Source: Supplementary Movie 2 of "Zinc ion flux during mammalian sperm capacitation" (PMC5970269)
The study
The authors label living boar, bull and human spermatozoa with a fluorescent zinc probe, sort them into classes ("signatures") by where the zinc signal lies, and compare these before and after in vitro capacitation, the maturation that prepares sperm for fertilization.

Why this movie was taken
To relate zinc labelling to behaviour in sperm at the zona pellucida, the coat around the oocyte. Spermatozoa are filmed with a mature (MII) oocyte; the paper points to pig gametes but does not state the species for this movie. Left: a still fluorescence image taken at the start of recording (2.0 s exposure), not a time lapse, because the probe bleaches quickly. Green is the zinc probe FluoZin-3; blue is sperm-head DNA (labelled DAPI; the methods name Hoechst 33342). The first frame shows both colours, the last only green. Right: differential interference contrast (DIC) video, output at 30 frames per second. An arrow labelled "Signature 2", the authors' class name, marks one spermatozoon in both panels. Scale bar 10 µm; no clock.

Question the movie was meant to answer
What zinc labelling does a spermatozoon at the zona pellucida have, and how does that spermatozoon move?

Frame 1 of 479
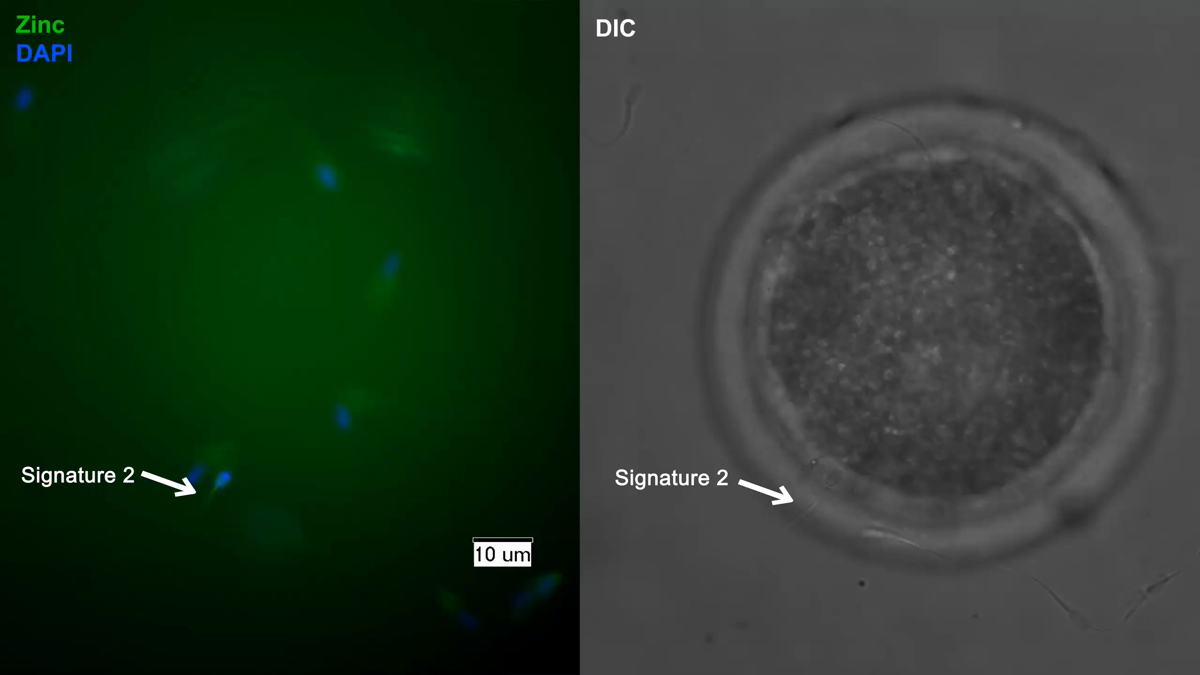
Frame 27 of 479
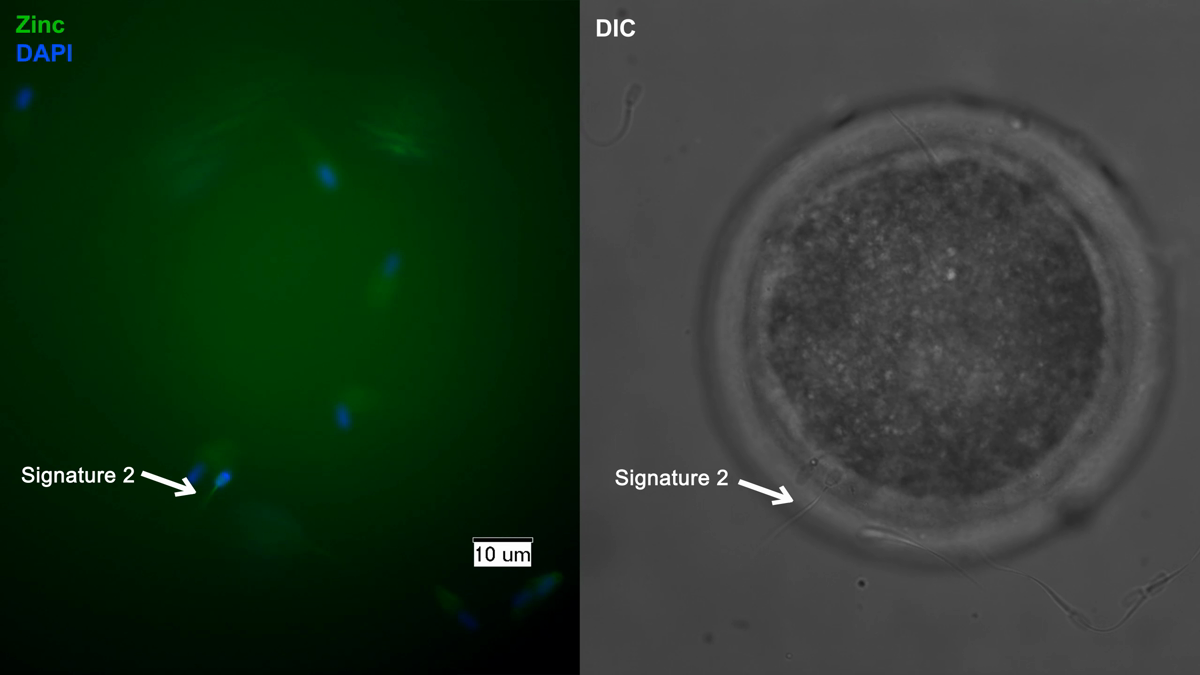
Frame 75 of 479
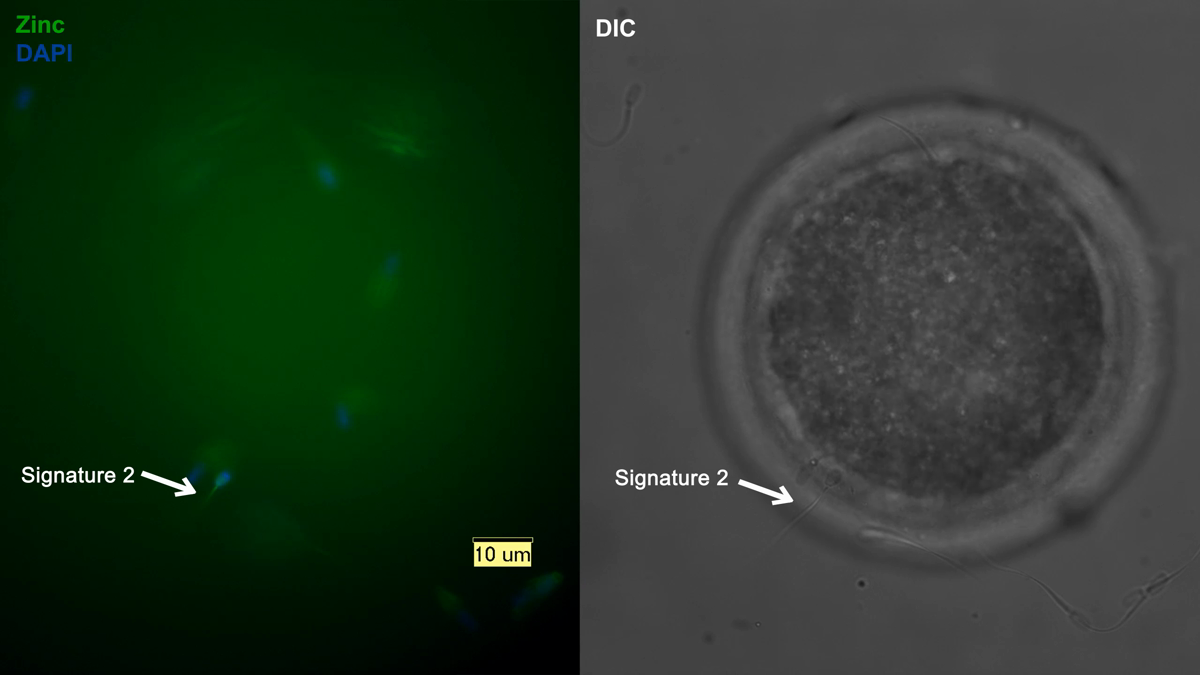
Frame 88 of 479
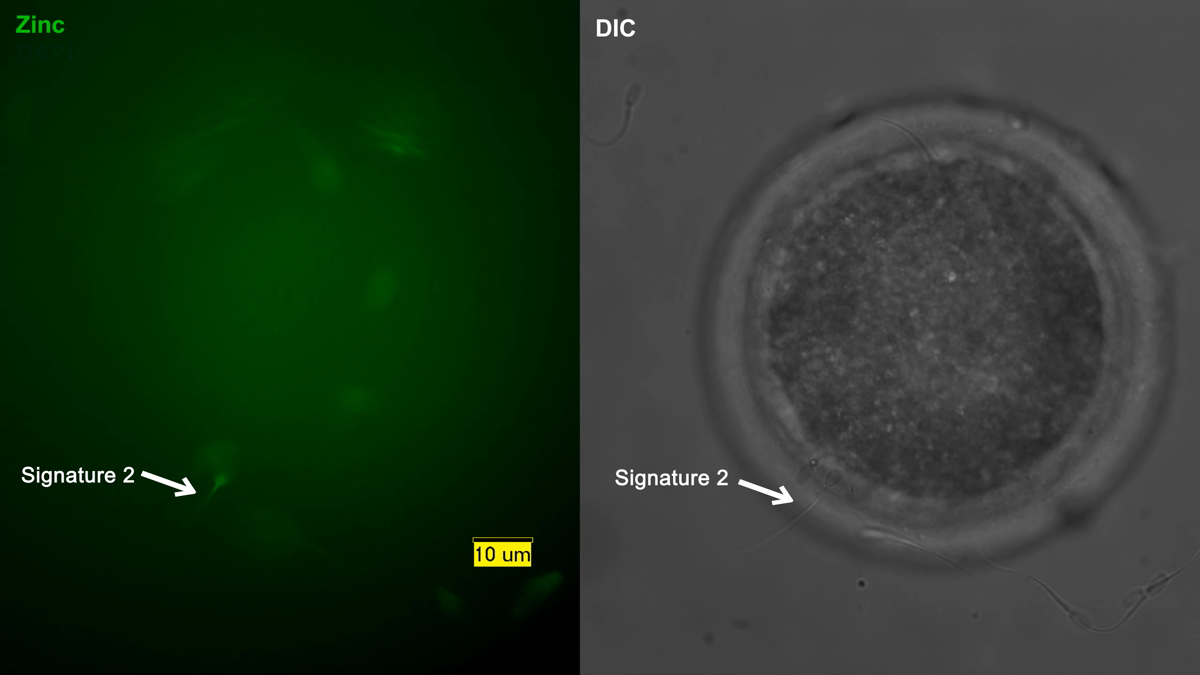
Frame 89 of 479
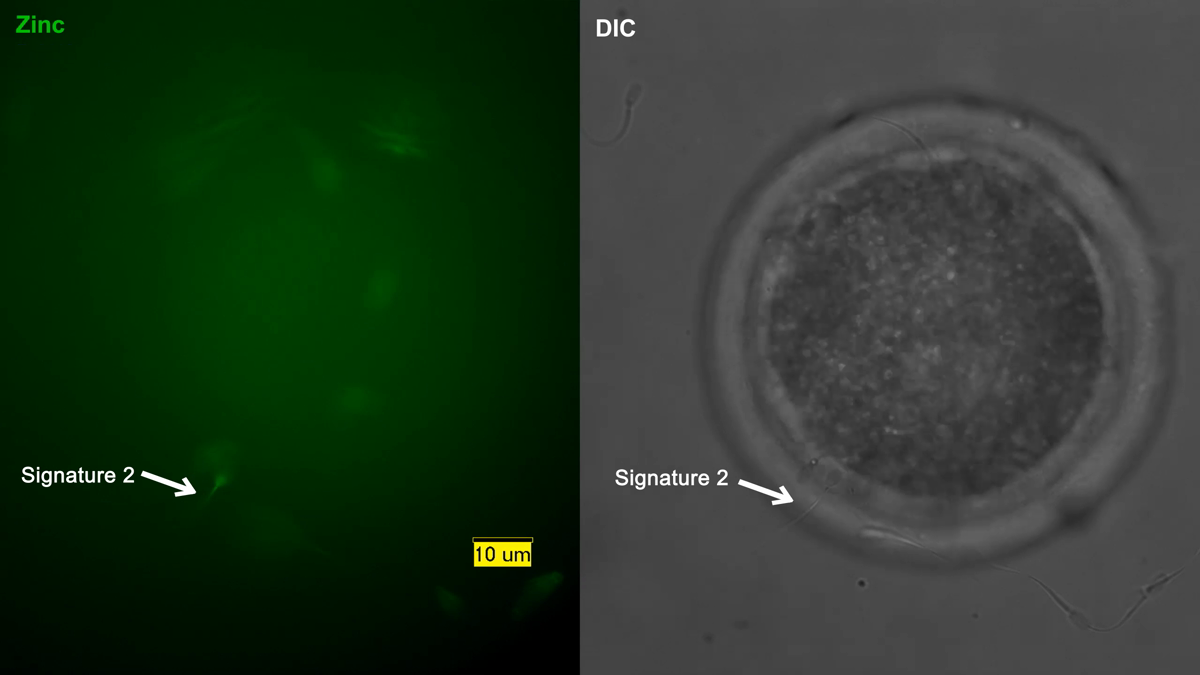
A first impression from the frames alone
Both beating sperm may have heads deep in the coat, not on its surface. In projection both heads lie near the ooplasm border while their tails run outward across the clear coat. The marked head, the neighbouring oval and the oocyte rim are all fairly sharp together, which would fit heads near the equatorial plane and therefore inside the inner zona or next to the perivitelline space. The surrounding coat could then limit bend size and explain both the fixed heads and the shallow beat. It would also place zinc-retaining sperm later on the fertilization path than an early capacitation label suggests. Lying on the coat above or below the equator remains possible, since a single projection does not give depth.

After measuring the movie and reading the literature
Sperm heads not shown deep in egg coat
Two beating sperm seem to have their heads deep inside the egg coat, but the image gives no depth, most objects on the egg's rim are out of focus while the marked head is sharp, and binding to the coat surface above or below the egg's middle is the more likely reading.

The deciding test, a depth scan, does not exist for this movie, so head depth can only be inferred from one egg and one marked sperm. Depth matters because a sperm that has crossed most of the egg coat is at a later stage than one stuck outside.

The projected position is right for one of the two heads. The marked head lies at 0.76 of the coat radius, over the inner coat and the space beneath it, with its tail running outward. The second lies at 0.66, over the egg cell itself.

The supporting claim, that head and egg rim are sharp together, mostly fails. Four of six objects on the rim have edges 11 to 20 px wide, and the rim 15 px, against 3.1 px for the marked head. Attached rim objects must lie near the egg's middle plane, so the focus is probably elsewhere. Two of two heads projecting over the egg's centre have DNA about as compact as free heads, pointing the same way. The second head is itself blurred, and its tail swings up to 6.8 px inside the coat outline, which a buried tail should not do.

Several measurements go the other way. Two of six rim objects are only mildly blurred (5.5 and 6.8 px). The marked tail stays 1.5 to 3.0 px wide along its length, so it is nearly level rather than sloping out of focus as I first wrote. The marked DNA is narrower than that of free sperm, so those are an imperfect reference. It is also shorter, as in a tilted head, but the second head is not.

The marked tail hardly moves near the head: 0.05 head lengths at one head length, against 0.26 and 0.44 in two signature 2 sperm without an egg. That would fit a tail held by the coat, but the one sperm lying along the lower rim is equally quiet near its neck.

No other movie contains an egg (0 of 3), and the clip loops after about 86 frames. The paper calls the sperm zona-bound and, in the passages and figures examined, gives no depth. The nearest study, in mouse, established penetration by scanning focus in three positions.

What is seen is position, focus and motion; depth and any cause of the small beat are untested. For the marked sperm I give surface binding 65%, oblique partial embedding 22%, and the inner coat or space beneath it 13%. The movie does not support heads deep in the coat for both sperm; a depth scan would settle it.

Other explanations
1) Marked head partly or obliquely embedded in the zona wall, away from the equator: about 22%. For: radial, level tail; sweep 0.05 head lengths at one head length from the neck, against 0.26 and 0.44 in 2 of 2 signature 2 sperm without an egg. Against: 1 of 1 sperm lying along the lower rim has an equally quiet proximal tail, so embedding is not needed.
2) Marked head in the inner zona or perivitelline space near the equator (first reader): about 13%. For: projected place, level narrow tail, 2 of 6 rim objects only mildly blurred. Against: 4 of 6 rim objects strongly blurred; disc heads compact.
3) Second head deep in the coat: about 8%. Against: overlies the ooplasm, blurred, wide sweep inside the zona outline. The remaining 12% is partial embedding.
4) Rim blur is refraction, or the dark rim objects are intrinsically diffuse, not defocused: not excluded. The narrow tail over the rim argues against a general rim blur, but its light may not pass through the egg. The disc-head clue would fail if those heads were condensed inside the ooplasm.

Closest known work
Nearest: PMC12894720 (mouse, 2025; opened, passages): heads in the perivitelline space with the flagellum trapped in the zona. Same idea that the coat constrains the tail; differs because penetration there was established by scanning focus through each egg and checking three positions, and zinc was not the subject.
PMC3463667 (human time-lapse; opened, passages): sperm arrested within the zona with an actively moving tail, over time; no zinc in the passages read.
PMC7139966 (Kerns 2020; opened, passages): zinc signatures and zinc inhibition of coat-digesting proteases; no imaging of head depth in the passages read.
PMC5970269 (source; opened): same sperm called zona-bound; depth not addressed.
Left as new: only the untested possibility that a signature 2 sperm is already inside the coat.

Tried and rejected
Fine-to-coarse texture ratio: background-dependent, replaced by edge width. Loss of tail focus as evidence of slope: rejected after measuring width. Quiet proximal tail as proof of embedding: rejected because the surface-lying rim sperm shows it too. Foreshortening: not decisive (1 of 2 heads). Fine-detail energy by annulus falls outward, but texture also changes, so not used. Tracking points dropped: rim sperm x = 930, marked r = 190 in a check and second sperm nearest its head (out of line with neighbours), second sperm r = 220 in a check (correlation 0.57), movie 3 at 1.75 head lengths (correlation 0.71).

